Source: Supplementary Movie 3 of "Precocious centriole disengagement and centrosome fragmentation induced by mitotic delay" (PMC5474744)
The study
The authors hold cultured human hTERT-RPE1 cells (immortalized retinal-pigmented epithelium) in prometaphase for defined times, then release them, and ask whether the length of the mitotic delay matters for centrosomes and centrioles. Cells are first synchronized in G2 with the CDK1 inhibitor RO3306, then released into monastrol, an Eg5 kinesin inhibitor that blocks bipolar spindle assembly. Washing monastrol out lets spindle assembly resume.

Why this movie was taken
It follows centrioles live in one cell released after a long arrest (8 h in monastrol); other cells were filmed after a 1 h arrest for comparison. The cell expresses eGFP-centrin-2, which marks centrioles, shown here in greyscale as bright spots over a diffuse cell signal. Single panel; confocal z-stacks taken every minute at 37 °C and shown as maximum intensity projections. The printed clock (min:s) runs from 03:00 to 37:00; imaging began about 3 min after washout. No scale bar is visible in the frames supplied. Microtubules and DNA are not labelled.

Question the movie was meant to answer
How are the centrioles positioned after release from the long arrest, and how, if at all, do their positions relative to one another change over time?

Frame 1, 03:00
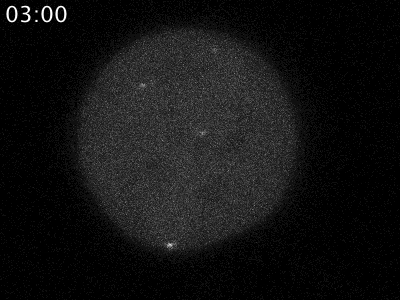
This is a single human RPE1 cell held in mitosis for 8 h and just freed from monastrol. A normal cell enters mitosis with two centrosomes, each built from a mother centriole and a daughter held tightly beside it, both embedded in pericentriolar material that nucleates microtubules. Eg5 slides antiparallel microtubules to push the centrosomes apart into two spindle poles. Without Eg5 the centrosomes usually stay close together inside a monopolar spindle. Mother and daughter normally disengage only around mitotic exit, a step that depends on Plk1 and separase. The experiment asks whether a long delay loosens that pairing early, and where the centrioles go once Eg5 works again.

Three minutes after washout the cell is still round, as expected for mitosis. Its eGFP-centrin-2 marks four separate spots, matching the four centrioles expected: one bright at the cell margin, one near the middle, and two fainter ones in the opposite half. They lie micrometres apart by the scale of the cell, not as two tight pairs, so the centrioles have probably already disengaged and dispersed. Because depth is flattened here, true separations can only be larger. Spots alone cannot exclude centrin aggregates, or show which centrioles are mothers or which organize microtubules.

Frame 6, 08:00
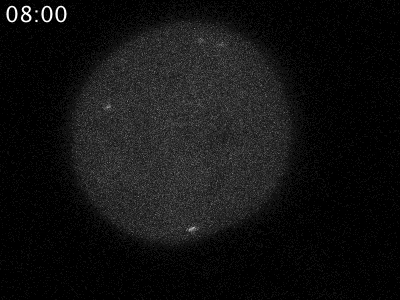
One centriole, near the cell middle at 03:00, has travelled almost to the cell margin and now lies beside the one already there. The gap between them narrows at every minute, most steeply in the first, when about a third of it is lost, and ends at a quarter of its starting length. They remain two distinct spots, so this is approach rather than re-engagement, and a remaining difference in depth would be hidden in projection. The other two stay apart: one circles around the cell, ending only slightly further out but well away from the converging pair, and the bright one shifts along the opposite edge.

Such steady travel points to active transport. Recovering Eg5 would tend to push separate asters apart; dynein or the minus-end motor HSET could draw two microtubule-organizing centrioles together, or both might be carried to a shared pole. The three outer centrioles also shift in the same rotational sense, but by unequal amounts (roughly 5°, 15° and 30°), so whole-cell turning alone cannot explain the convergence.

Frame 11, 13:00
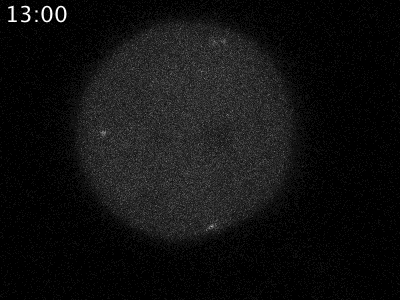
The two neighbouring centrioles draw still closer, while the two single ones stay apart from them and from each other. The pair's gap holds nearly steady from 08:00 to 10:00, then halves by 13:00, with the two spots still resolved. That pause followed by renewed approach suggests intermittent pulling, probably by dynein or HSET focusing their microtubules into one pole, though centrin alone cannot show this.

The lone lateral centriole moves away from the pair and now lies about equally far from it and from the brightest centriole. The brightest one slides along its edge but stays about 85% of a cell diameter from the pair. The pair does not share the rotation of these two, so whole-cell turning cannot explain the rearrangement. A compact centrin-poor patch has become distinct, and by 13:00 it sits close to midway between the pair and the brightest centriole. It is probably chromosomes excluding the reporter, which would favour a bipolar axis with a stray centriole over three equal poles, but DNA is unlabelled. The cell remains round, with no sign of mitotic exit.

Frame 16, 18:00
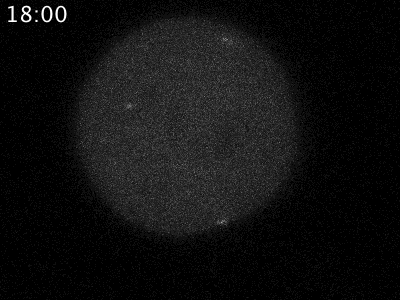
The lone lateral centriole reverses course: having moved away from the pair before 13:00, it now leaves the outer cytoplasm and heads inward and toward them. Its gap to the pair barely changes until 14:00, then shrinks each minute, fastest from 15:00 to 17:00, for about a fifth in all. Its distance to the brightest centriole stays nearly constant, as does the pole-to-pole-like span between that centriole and the pair. The cell's long-range layout is therefore holding while one centriole crosses it.

This weakens the idea that the lateral centriole anchors a stable third pole. More likely, dynein or HSET is starting to gather its microtubules toward the pair's pole, although chromosome or cortical forces could also move it, and movement in depth is hidden. The pair's small gap fluctuates without trend until 17:00, then roughly halves by 18:00, when the two are hard to resolve. One minute cannot tell a real step together from overlap. The cell remains round.

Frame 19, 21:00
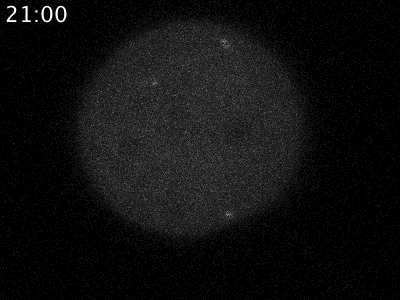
The lone centriole keeps travelling toward the pair. Its gap to the pair shrinks every minute, by about 30% in all, with the largest step after 20:00. Nearly all the movement is its own, as it crosses the cytoplasm while the pair stays near the margin. This one-sidedness fits a small aster being reeled in along microtubules of a better-anchored pole, though no microtubules are seen. If the cell is about 20 µm across, as mitotic RPE1 cells often are, the speed is roughly 1 µm per minute, far slower than dynein carrying free cargo and more like a motor working against the drag of microtubule arrays.

The brightest centriole stays alone on the far side, only about 5% nearer the pair, so the opposition of the two presumed poles survives. This favours clustering at one pole over collapse of the whole array. The pair's centrioles keep the close spacing they reached at 18:00, under 3% of the cell's diameter throughout, so their last step together has held and was not a momentary overlap.

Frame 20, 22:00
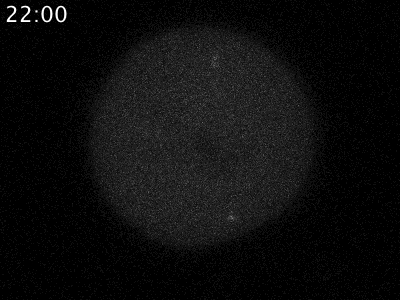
The lone centriole can no longer be identified where it sat a minute ago, and this interval does not show that it joined the pair. Reaching them would have meant crossing over a third of the cell in one minute, several times its earlier pace. The whole cell's diffuse centrin signal also drops by about 16% in this one minute, against roughly 1% in any other, and the cell is displaced, so the recording itself was probably refocused or reset. The lone centriole was bright enough to survive that dimming, so it has more likely left the imaged depth than simply faded.

The pair, two faint spots with no clear change in their gap, now lies further in from the margin and sideways relative to the cell body, while the brightest centriole shifts less. Their projected separation is smaller by nearly a tenth, and the centrin-poor patch has also changed place. A roll or tilt of the cell, or a changed imaging depth, could explain all of this without real spindle shortening. The two occupied sides still face each other, and the cell remains round.

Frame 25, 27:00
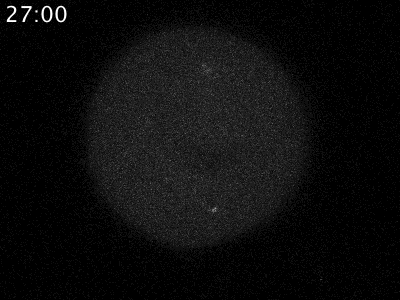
The two centriole groups face each other ever more compactly while the centrin-poor zone between them spreads into a band across their axis, as expected if a bipolar spindle is consolidating and its chromosomes are gathering toward a plate. The pair and the brightest centriole both move inward from the margin, and their projected separation shrinks almost minute by minute, by about 10% in all, while the cell's diameter hardly changes. If the cell is about 20 µm across, they are now roughly 13 µm apart, plausible for poles of a metaphase spindle. Inward motors, or tension from chromosomes gaining attachment to both poles, could balance Eg5's outward push at this shorter length, although a 25° tilt in depth would look the same.

The band lies somewhat nearer the brightest centriole than the pair. It is probably chromosomes excluding the reporter, but DNA is unlabelled, and a plate turning edge-on would also look like this. The pair stays close without fusing. The missing centriole does not reappear as a separate spot. The brightest spot sometimes looks elongated, so it could hold two centrioles, but noise prevents a firm count. The cell remains round.

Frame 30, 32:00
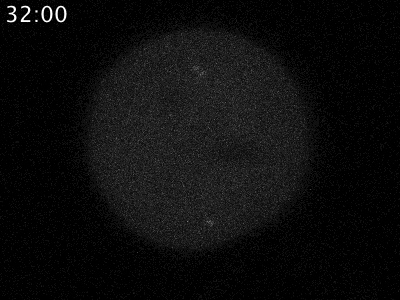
The two centriole groups hold the cell in a bipolar arrangement, still in mitosis without visible anaphase. Their separation springs back by about 6% from 27:00 to 28:00 and then stays nearly flat, so the earlier shortening was not a lasting settlement; it was more likely fluctuation, or tilt in depth, around a length where Eg5's outward push is balanced by inward motors and chromosome tension. Anaphase elongation should instead have continued, with the cell lengthening, and the cell stays round.

The centrin-poor band persists across the axis, roughly midway between the groups though shifted sideways and slightly toward the single spot. That is where a metaphase plate would sit, probably chromosomes excluding the reporter, and it has not split.

The paired centrioles remain neighbours, with a small, variable gap rather than re-engaging. The opposite spot dims by about 40%, while the diffuse signal falls only about 5%, so bleaching alone cannot account for it; a change in depth is more likely, and at times the spot looks double. A two-and-two distribution is therefore possible, but unproven.

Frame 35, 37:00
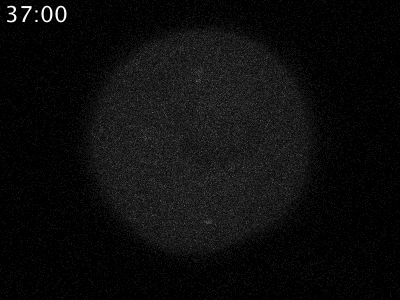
The cell ends the movie 37 min after washout still in mitosis, its bipolar arrangement holding without anaphase. The span between the opposed centriole groups shortens by only about 4%, mostly by 34:00 as the pair shifts inward, and then stays flat. The centrin-poor zone, probably the chromosomes, still lies unsplit across the axis, now closer to its centre, as if alignment is continuing.

The paired centrioles share a pole but move relative to each other: they lie roughly across the axis at 34:00 and nearly along it by 37:00, with a small gap remaining. Such pivoting fits disengaged centrioles gathered by microtubule motors, although noise makes their orientation uncertain.

A faint spot appears in the lateral cytoplasm at 36:00 and is barely detectable nearby at 37:00. It could be the missing centriole back within the imaged depth, which would weaken the two-and-two idea, or a centrin aggregate. So centrioles widely scattered after long arrest can partly regroup, but complete clustering is not shown.

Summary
In mitosis, mother and daughter centrioles normally stay tightly paired at each spindle pole. Eg5 pushes the poles apart, while dynein and HSET focus microtubule minus ends. In this cell, arrested for 8 h, eGFP-centrin-2 marks four centriole-like spots scattered micrometres apart at 03:00, so the pairs had probably already disengaged. Between 03:00 and 13:00 one centriole travels from the cell middle to a peripheral neighbour, shrinking their gap from over a third of the cell's diameter to a few per cent. The lateral centriole first moves away, then reverses and cuts its distance to this pair by nearly half from 13:00 to 21:00. It is lost at 22:00, when the whole cell's signal drops abruptly and the cell is displaced, probably a refocus or reset of the recording. The brightest centriole stays on the opposite side throughout. A centrin-poor patch, probably chromosomes, lies between the two groups by 13:00 and spreads into a band across their axis by 27:00. From 28:00 the groups hold a fairly steady separation. This suggests a bipolar spindle, with motors probably doing the gathering. The cell is still round, without visible anaphase, at 37:00.

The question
The movie answers partly. After the long arrest the centrioles begin widely separated, apparently disengaged (03:00), and their positions change greatly. Two come together and remain neighbours (03:00 to 13:00, then to 37:00). A third approaches them (14:00 to 21:00), while the fourth stays opposite. Scattered centrioles can therefore at least partly cluster after washout, giving a bipolar-looking arrangement (27:00 to 37:00). The pair ends about 3-4% of the cell's diameter apart, similar to the tight doublets in a companion cell released from monastrol (Supplementary Movie 1), so spacing alone cannot show re-engagement or exclude it. Other work found centrioles prematurely separated in RPE1 and HeLa cells held in mitosis by another Eg5 inhibitor, needing Plk1 but not separase [PMC4583256]. The third centriole's fate is unknown after 22:00, apart from a faint lateral spot at 36:00 that could be it, so neither three-and-one nor two-and-two is proven. One cell, flattened depth and unlabelled microtubules limit the answer.

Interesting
First, the centrioles regroup one after another: the lateral one moves persistently toward the pair only after 14:00. Clustering may wait until a stronger pole has formed, or until microtubules reach the stray centriole. The order is clear, the cause speculative. Labelling microtubules and inhibiting dynein or HSET would test it.

Second, the opposed groups leave the cell margin, their projected span falling from about four-fifths of the cell's diameter at 21:00 to about two-thirds by 27:00. Cortical pulling may yield to spindle-internal tension as chromosomes attach. About half of that fall comes in the single minute when the recording changed; the rest is gradual. I am moderately sure of the later inward shift, less of true shortening, since tilt could mimic it. Three-dimensional tracking with kinetochore and microtubule labels would decide.

Third, the spots differ in brightness from the start, the brightest being two to three times the others, and it stays opposite the pair. It might be two unresolved centrioles, or a mother with more centrin, or simply better focused; confidence is low. CEP164 (mature mother) labelling with expansion microscopy of the same cell would distinguish these.

